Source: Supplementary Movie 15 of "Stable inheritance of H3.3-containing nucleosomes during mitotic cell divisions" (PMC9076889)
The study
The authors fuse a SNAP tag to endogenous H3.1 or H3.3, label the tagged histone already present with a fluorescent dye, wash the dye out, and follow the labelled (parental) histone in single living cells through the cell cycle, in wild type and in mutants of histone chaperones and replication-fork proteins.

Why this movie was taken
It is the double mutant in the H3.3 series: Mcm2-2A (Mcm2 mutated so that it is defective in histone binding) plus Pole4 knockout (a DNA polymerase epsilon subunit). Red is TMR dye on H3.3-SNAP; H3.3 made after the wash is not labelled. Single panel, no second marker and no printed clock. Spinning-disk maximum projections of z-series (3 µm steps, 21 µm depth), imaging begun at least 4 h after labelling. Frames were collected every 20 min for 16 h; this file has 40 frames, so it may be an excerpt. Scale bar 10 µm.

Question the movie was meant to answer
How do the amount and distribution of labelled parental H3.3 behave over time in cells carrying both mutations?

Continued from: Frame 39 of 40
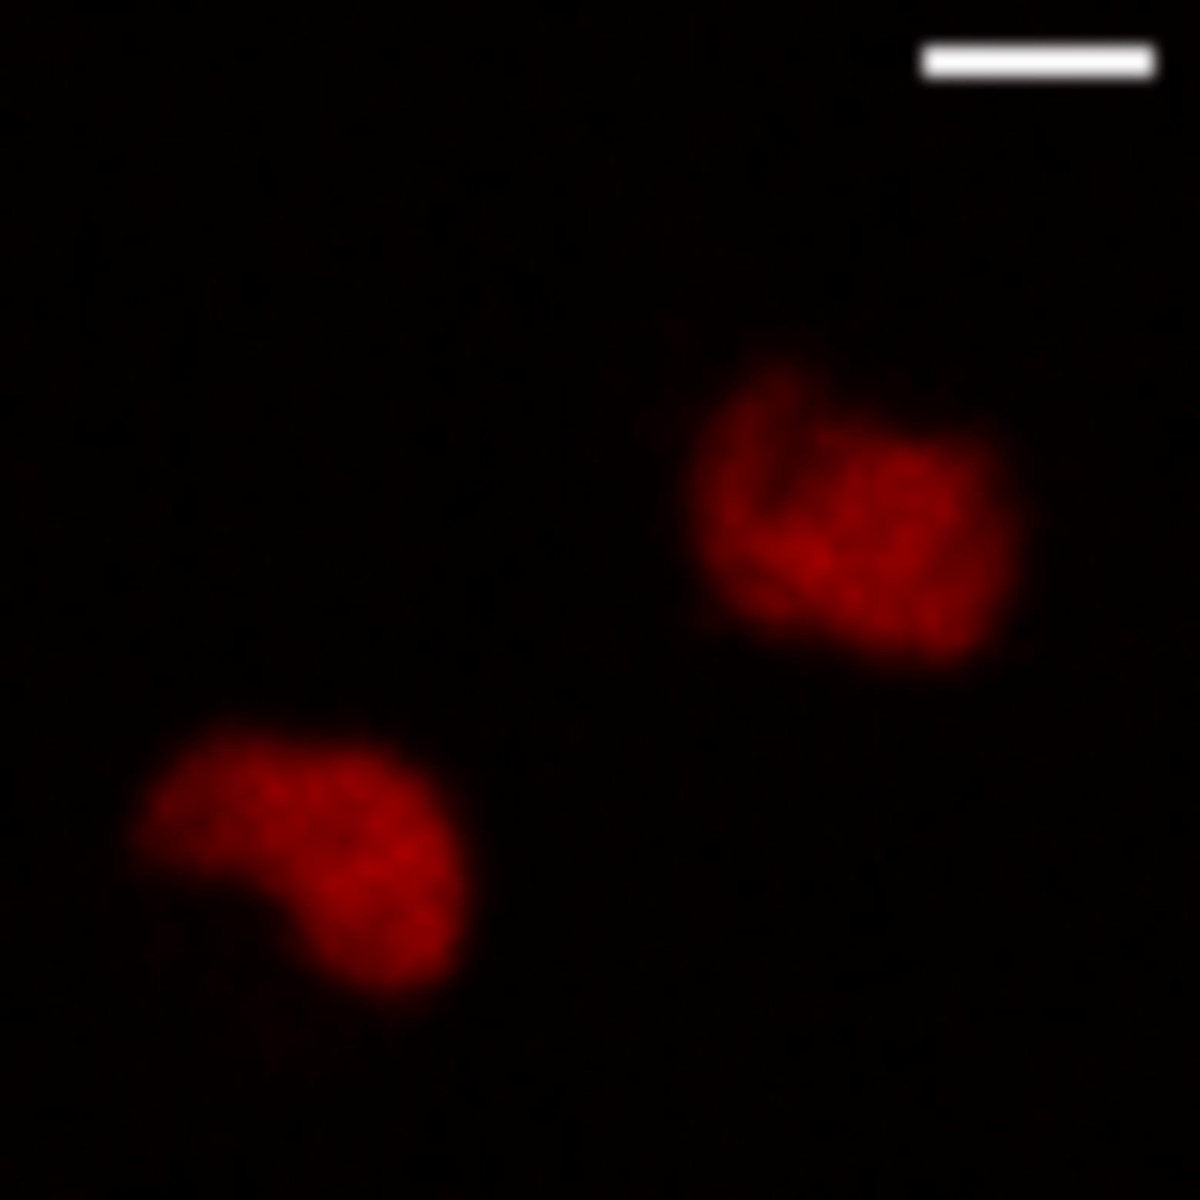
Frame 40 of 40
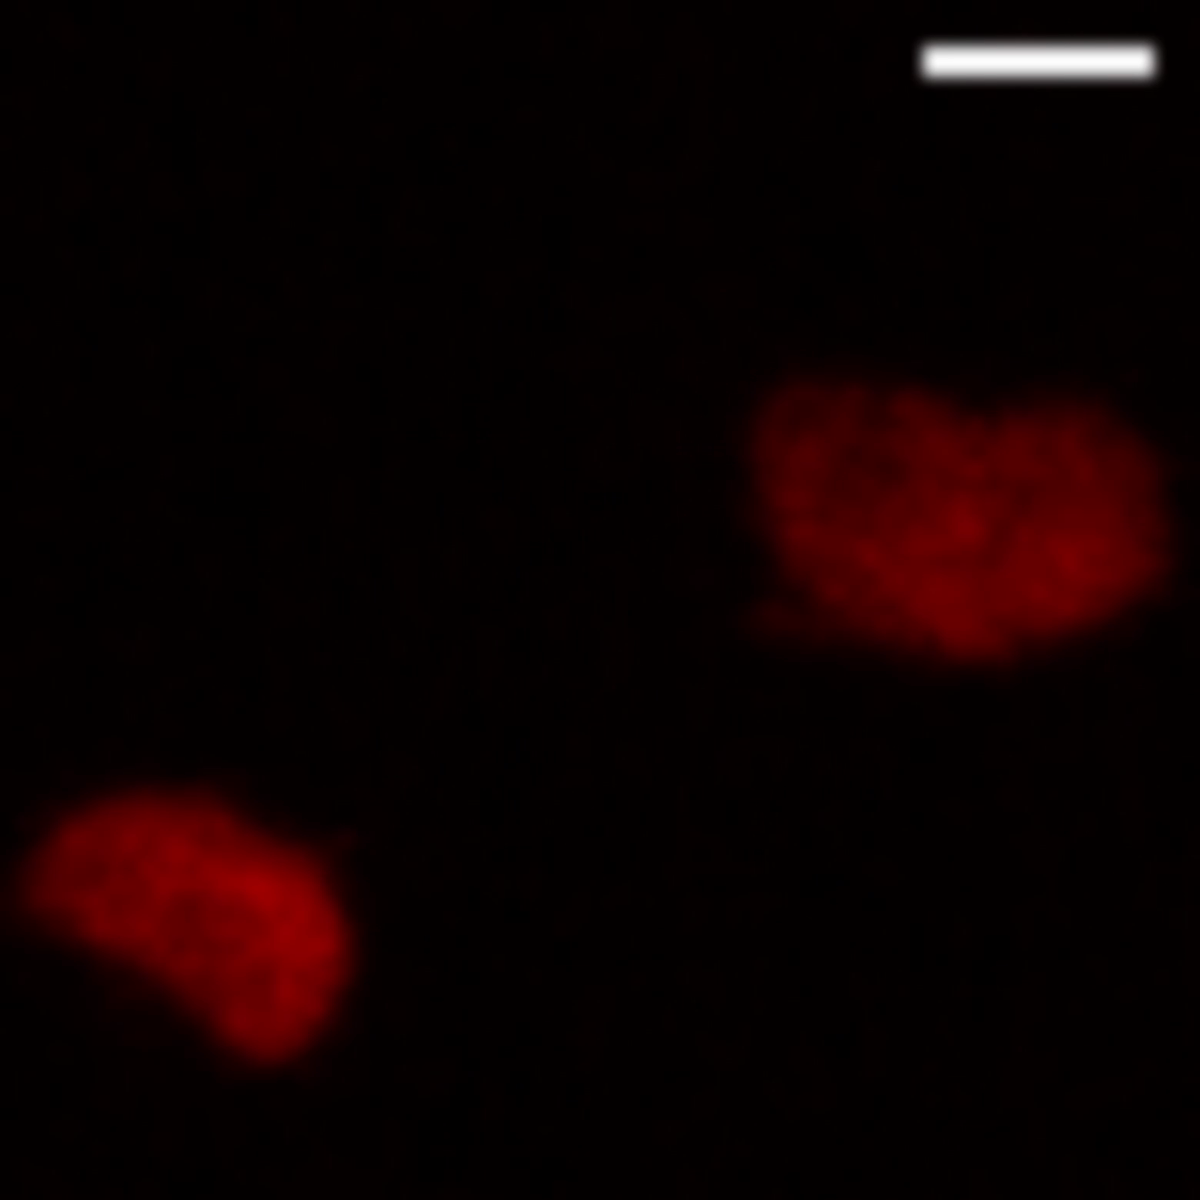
The daughters keep crawling apart as their early G1 nuclei expand, out of step with each other. Each moves about 4–6 µm in opposite directions, widening the gap from about 27 to 37 µm, too far for a spindle alone, so active cell movement is likely. One nucleus spreads to about 17 by 12 µm; the other stays more compact while its hollow becomes shallower. A weakly labelled patch in each may be a nucleolus re-forming.

Parental H3.3 is now visibly dimmer in the more spread nucleus. Its larger area roughly offsets this, so uneven decondensation or flattening explains the difference better than unequal inheritance or sudden loss.

Each nucleus bears a faint tuft roughly facing its sister, so I dismissed a bridge too firmly: these may be remnants of one, or small nuclear blebs, but no connection is visible.

Substantial old H3.3 thus remains in both daughters despite both mutations. Partial replication-linked loss would need total-intensity measurements against wild type.

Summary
At replication forks, old H3–H4 is normally passed to the new strands partly through Mcm2 (lagging strand) and Pole3–Pole4 (leading strand), the two routes impaired here. H3.3 made after the wash is dark, so the TMR label follows old histone only. Times assume consecutive frames. For about 11 h (frames 1–35) one interphase cell kept labelled H3.3 throughout its chromatin while its soft nucleus was repeatedly bent and released. The projected nuclear area rose about 2.2-fold, from about 158 to 343 µm², and mean brightness fell to about 43% of its start. Brightness times area fell by only about 8–12% over that time. Label density tracked nuclear area even through brief squeezes, so growth, flattening and dilution among unlabelled histones explain nearly all of the dimming. Chromatin coarsened by 11 h 20 min (frame 35) and had condensed by 12 h (frame 37). Sister masses were separate by 12 h 20 min (frame 38), and then decondensed and moved apart until 13 h (frame 40). The 12 h before mitosis are close to a whole mouse stem cell cycle (about 11–14 h in serum and LIF [PMC6541595]), so much or all of S phase was probably included, but it was not marked.

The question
The movie answers this partly. In this double-mutant cell, parental H3.3 became less concentrated during interphase (frames 1, 7, 18, 35), stayed distributed through the nucleus except in probable nucleoli, remained on condensed chromosomes (frame 37), and reached both daughters in nearly equal amounts (frames 38–40). The two daughters together held about 95% of the pre-mitotic signal. Large loss is therefore unlikely. In three wild-type H3.3 cells from the paper (Movies 7, 10 and 16), the same measure changed between about +8% and −15% before mitosis; a second double-mutant cell (Movie 19) fell by about 15%, and an Mcm2-2A + Pole3 knockout cell (Movie 14) by about 8%. In Movies 16 and 19, geminin shows that H3.3 becomes less concentrated as geminin accumulates, in wild type and double mutant alike. So this movie shows no obvious loss beyond the wild-type range. One cell per movie, uncorrected bleaching and maximum projection could still hide a moderate defect. In other work, acute loss of both routes releases some old histones into the soluble pool, yet total old histone is not detectably reduced [PMC11837984]; re-deposition could reconcile that with retention here. Total nuclear label cannot show such relocation, nor strand bias.

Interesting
1. The sister chromatin masses had a faint trailing strand (frame 38), and each daughter nucleus later bore a tuft roughly facing its sister (frame 40). Incompletely replicated or entangled DNA could cause this, as could nuclear blebs. A similarly faint strand lies between the daughters in a wild-type cell (Movie 7), and a wild-type daughter in Movie 10 bears a tuft, so neither can be tied to the mutations. A small chromatin piece lags at anaphase in the second double-mutant cell (Movie 19). Confidence that these share a cause is low. Score PICH-, BLM- and RPA-positive bridges and 53BP1 bodies across genotypes.

2. The interphase nucleus became very large and probably flat, about 27 by 16 µm, and the daughters separated by 37 µm. Wild-type nuclei in the paper's movies are also large, often elongated or bent (up to about 290 µm²), and their daughters can also move well apart. Spreading of sparsely plated cells is thus likelier than a mutant effect, although this nucleus is at the large end; polyploidy or early differentiation remain guesses. Measure DNA content, OCT4, NANOG, E-cadherin and lamin A/C, comparing wild type on the same substrate.

3. The daughters re-expanded unevenly, and the more spread one looked dimmer. Its summed signal is no lower than its sister's, so unequal flattening or decondensation explains this; confidence is moderate to high. Compare summed H3.3 signal with a DNA dye in many sister pairs, using finer z-steps.

